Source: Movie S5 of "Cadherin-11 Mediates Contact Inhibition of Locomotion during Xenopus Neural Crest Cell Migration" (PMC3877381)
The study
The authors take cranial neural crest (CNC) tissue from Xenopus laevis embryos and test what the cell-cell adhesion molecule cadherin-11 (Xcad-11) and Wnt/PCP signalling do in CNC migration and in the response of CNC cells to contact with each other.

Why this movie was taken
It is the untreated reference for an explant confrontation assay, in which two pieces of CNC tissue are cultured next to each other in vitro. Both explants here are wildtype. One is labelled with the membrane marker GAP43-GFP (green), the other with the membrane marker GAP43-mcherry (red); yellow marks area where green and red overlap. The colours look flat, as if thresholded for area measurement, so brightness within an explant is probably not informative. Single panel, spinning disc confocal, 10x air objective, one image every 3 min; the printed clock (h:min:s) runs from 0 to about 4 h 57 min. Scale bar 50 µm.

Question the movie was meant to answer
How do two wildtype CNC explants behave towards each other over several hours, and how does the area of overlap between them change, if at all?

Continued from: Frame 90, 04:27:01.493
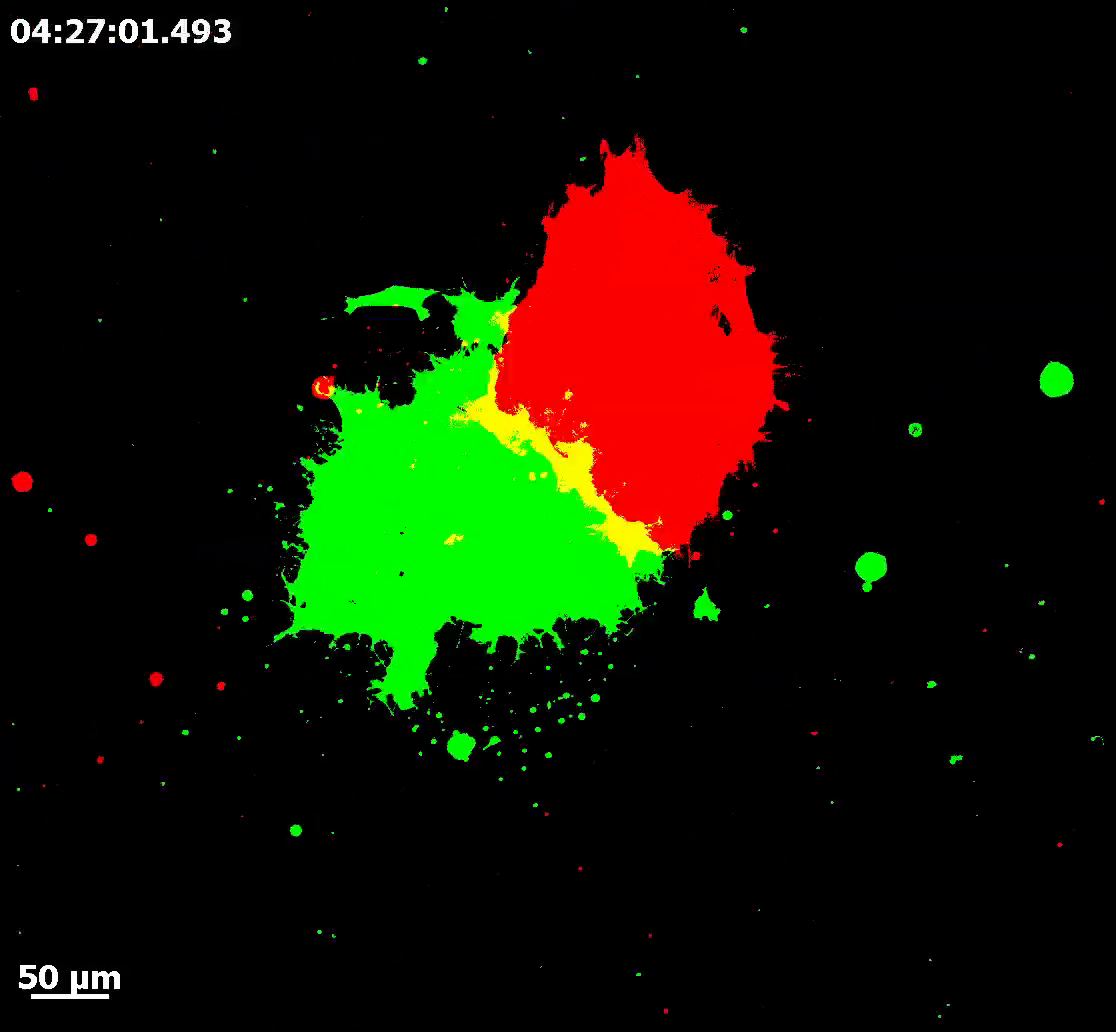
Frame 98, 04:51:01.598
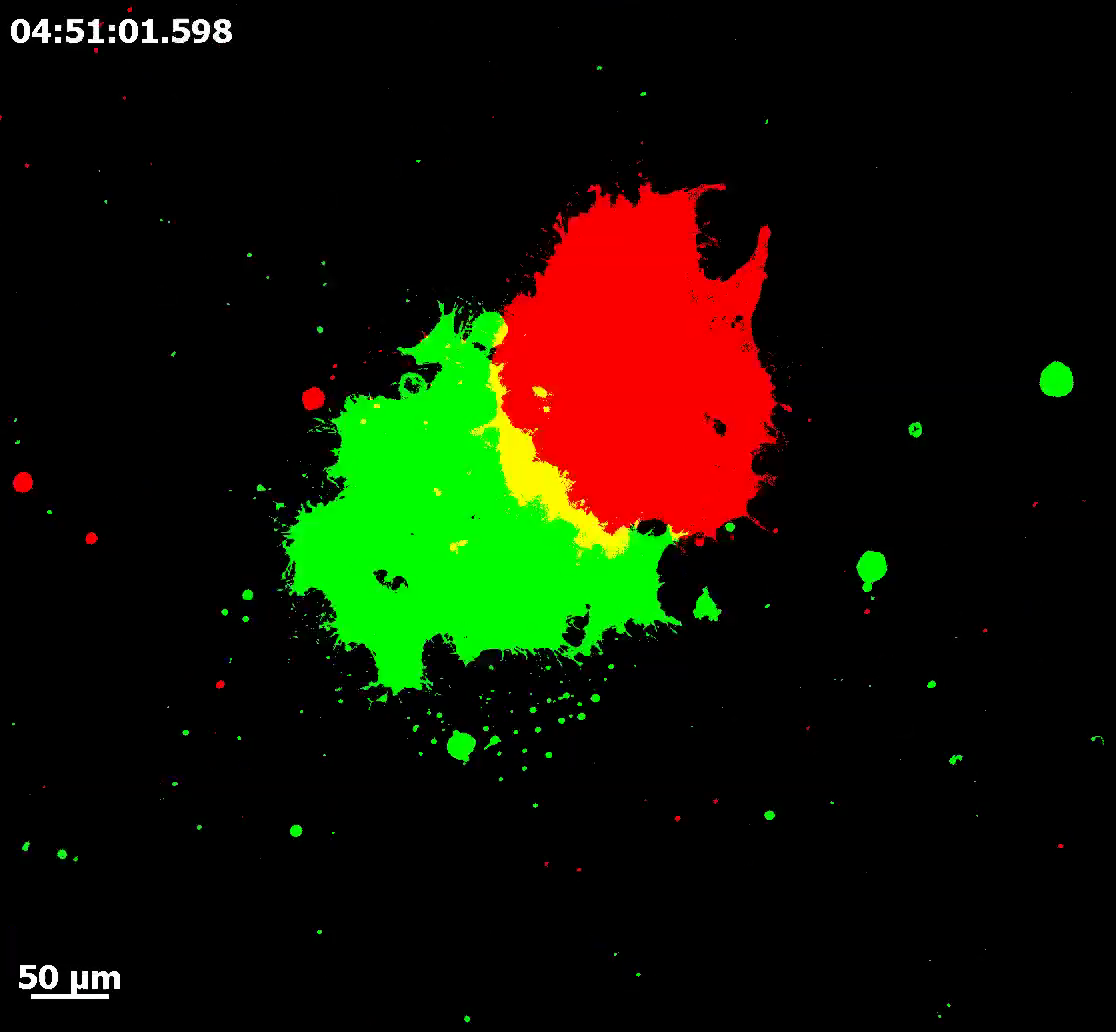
The GAP43-GFP sheet takes back its probable first single cell, so that departure was an excursion rather than dispersal. The cell's outer end retracts about 35-40 µm between 4:27 and 4:36, and its body rejoins the corner by 4:39. Adhesive strands may have reeled it in, or loss of its leading adhesions let it recoil. Mutual attraction, by which single crest cells near a cluster often join it in other work [PMC3272547], is possible but untested here.

The border cells stay joined over about 180 µm end to end, now bowed toward the GAP43-GFP side as mid-border overlap shifts roughly 20 µm that way. They overlap most at 4:42, when the strip deepens to about 25 µm and its area reaches about 3,700 µm², the largest so far, before a quarter of it is withdrawn by 4:48. So even the broadest overlap is quickly reduced. A GAP43-GFP intrusion into the neighbour is cut down to small islands by 4:51. A gap opens at one end only at 4:51, too late to call separation.

The GAP43-mcherry apex draws back about 30 µm while its far flank forms a spur beside a deep notch, perhaps a cell beginning to part. Holes in the GAP43-GFP sheet persist over 20 minutes, longer than before, suggesting sustained internal tension or loosening cohesion.

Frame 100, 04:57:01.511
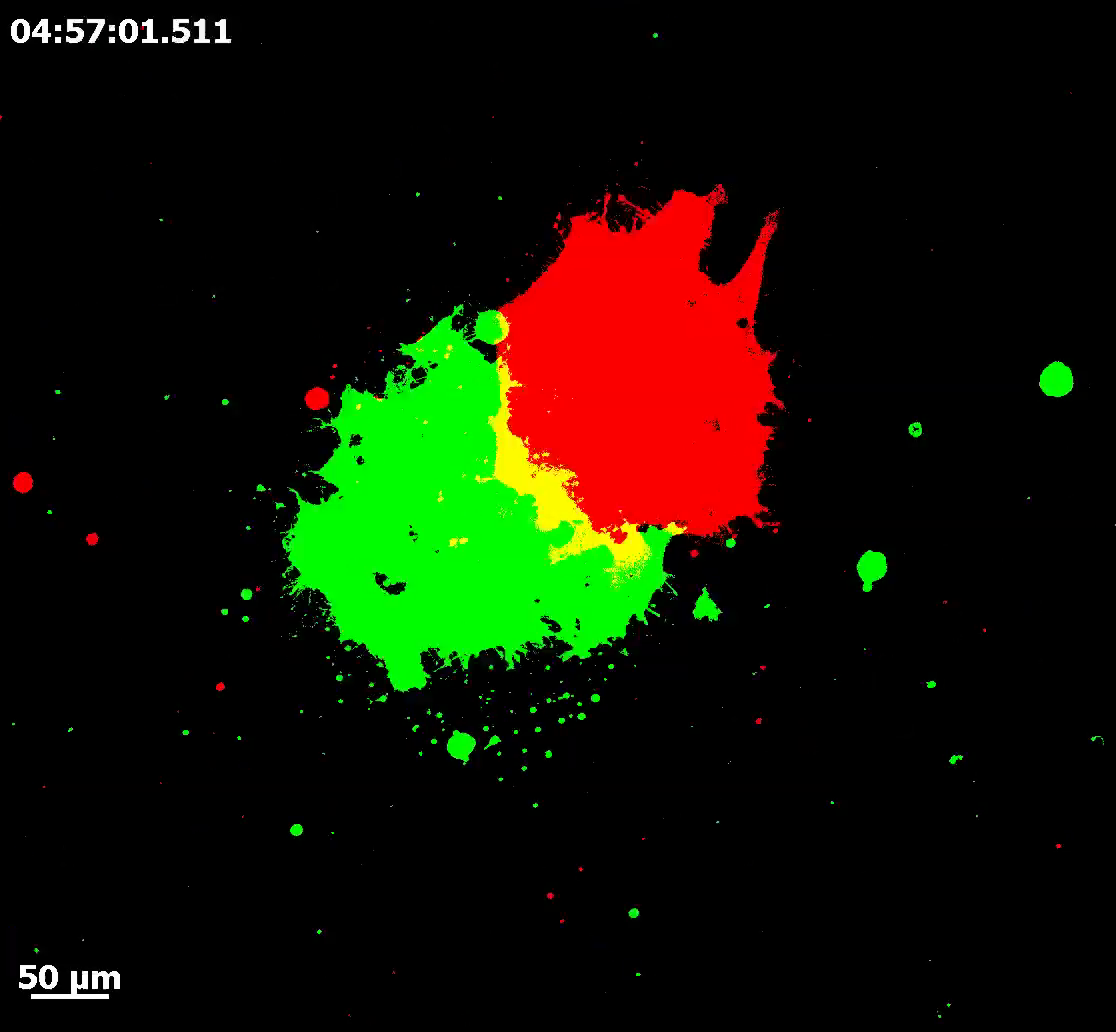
The border cells reseal one end of their contact, so the gap seen at 4:51 was a transient loosening and not the start of separation. The gap has narrowed by 4:54 and is nearly filled by 4:57. There, GAP43-mcherry membrane spreads about 15-20 µm further into the GAP43-GFP sheet, making a ragged patch some 25-30 µm deep, probably lamellae sliding over or under neighbours. The GAP43-GFP islands in the neighbour vanish, so overlap shifts again.

The GAP43-mcherry outer edge withdraws about 20 µm on one side after 4:54, leaving strands, while its spur lengthens about 10 µm, as contraction between anchored protrusions would produce.

After nearly five hours the wildtype sheets remain joined over roughly 165-185 µm. Their overlap area is about 3.5 times that at the start, yet only about 5% of their combined footprint and confined to the border. Contact inhibition may limit mixing, but adhesion evidently persists and neither sheet disperses. Without perturbation, this movie cannot assign those roles to Xcad-11 or Wnt/PCP.

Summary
Cranial neural crest cells crawl with actin protrusions and hold neighbours through cadherin contacts. In other work, contact inhibition turns colliding cells away, while mutual attraction and adhesion keep them grouped. Here two wildtype sheets, already touching at 0:00, stayed joined until 4:57. Both spread until about 1:10, while overlap rose and fell back by 0:45, then grew. From about 1:21 to 2:00 the GAP43-GFP sheet advanced while its footprint shrank by about a fifth, and the GAP43-mcherry sheet gave way and shrank by about a sixth. That push stalled by 2:18. From 2:24 border cells extended further over or under each other: one GAP43-mcherry tongue was largely gone by 2:57, whereas the GAP43-GFP patch at the bend lasted over an hour. Free edges repeatedly extended and recoiled, leaving strands and membrane fragments, probably as adhesions under tension released. A probable single GAP43-GFP cell left at about 3:51 but rejoined by 4:39. A border gap at 4:51 was nearly filled by 4:57. Neither sheet dispersed.

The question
The movie answers this for one pair. The two sheets remain attached, reshape and displace each other, but do not intermingle. Overlap area goes from about 900 µm² at 0:00 to 1,500 at 0:09-0:21, back to 830 at 0:45, then to about 1,700 at 1:21, 2,900 at 2:45, 3,500 at 3:21, 2,300 at 3:33-3:36, a peak of 3,700 at 4:42 and 3,200 at 4:57. That is a 3.5-fold rise in repeated advances and withdrawals, yet only from 1.7% to 5.3% of the combined footprint (6% at the peaks), in patches up to 25-30 µm deep along the border. A rounded GAP43-GFP body lying on the border at 4:57 adds slightly to it.

In the companion movie with Xcad-11-depleted GAP43-mcherry cells, overlap covers about 33% at 3:45, from 7% at its start; with Xcad-11 restored it is about 4% after 8.5 h. The wildtype pair therefore overlaps little by comparison. These are single pairs with unequal starting contact and size; 10x projection cannot separate overlying lamellae from invasion, and contact inhibition, Xcad-11 and Wnt/PCP are neither reported nor perturbed in this movie.

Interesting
1. The GAP43-GFP sheet shifts about 55 µm into its neighbour's ground while the GAP43-mcherry sheet moves aside by a similar distance and the border tilts steeply (0:00 to 4:57). This could be mutual attraction [PMC3272547], adhesive pulling, or unequal traction. The displacement is clear, the cause unknown. Swap labels, match explant sizes, block C3aR and use traction microscopy.

2. Double-labelled spots inside the GAP43-GFP sheet increase from about 3-4 per frame around 1:00-1:40 to 11 or so between 3:45 and 4:30. At least one, at 4:12-4:21, crosses the sheet at about 25-70 µm per 3 min, so it is probably debris drifting above. One patch, present since about 0:42, instead moves with the sheet at no more than about 1 µm/min and could be engulfed or attached GAP43-mcherry membrane. Confidence in uptake is low. High-magnification z-stacks with a lysosomal marker would test it.

3. The probable single cell's excursion and return (3:51 to 4:39) suggests that tethers or attraction recapture leavers. The sequence is fairly clear, the mechanism uncertain. Cut the tethers by laser, or block the C3a/C3aR mutual attraction known from other work [PMC3272547], and compare return rates across many cells.

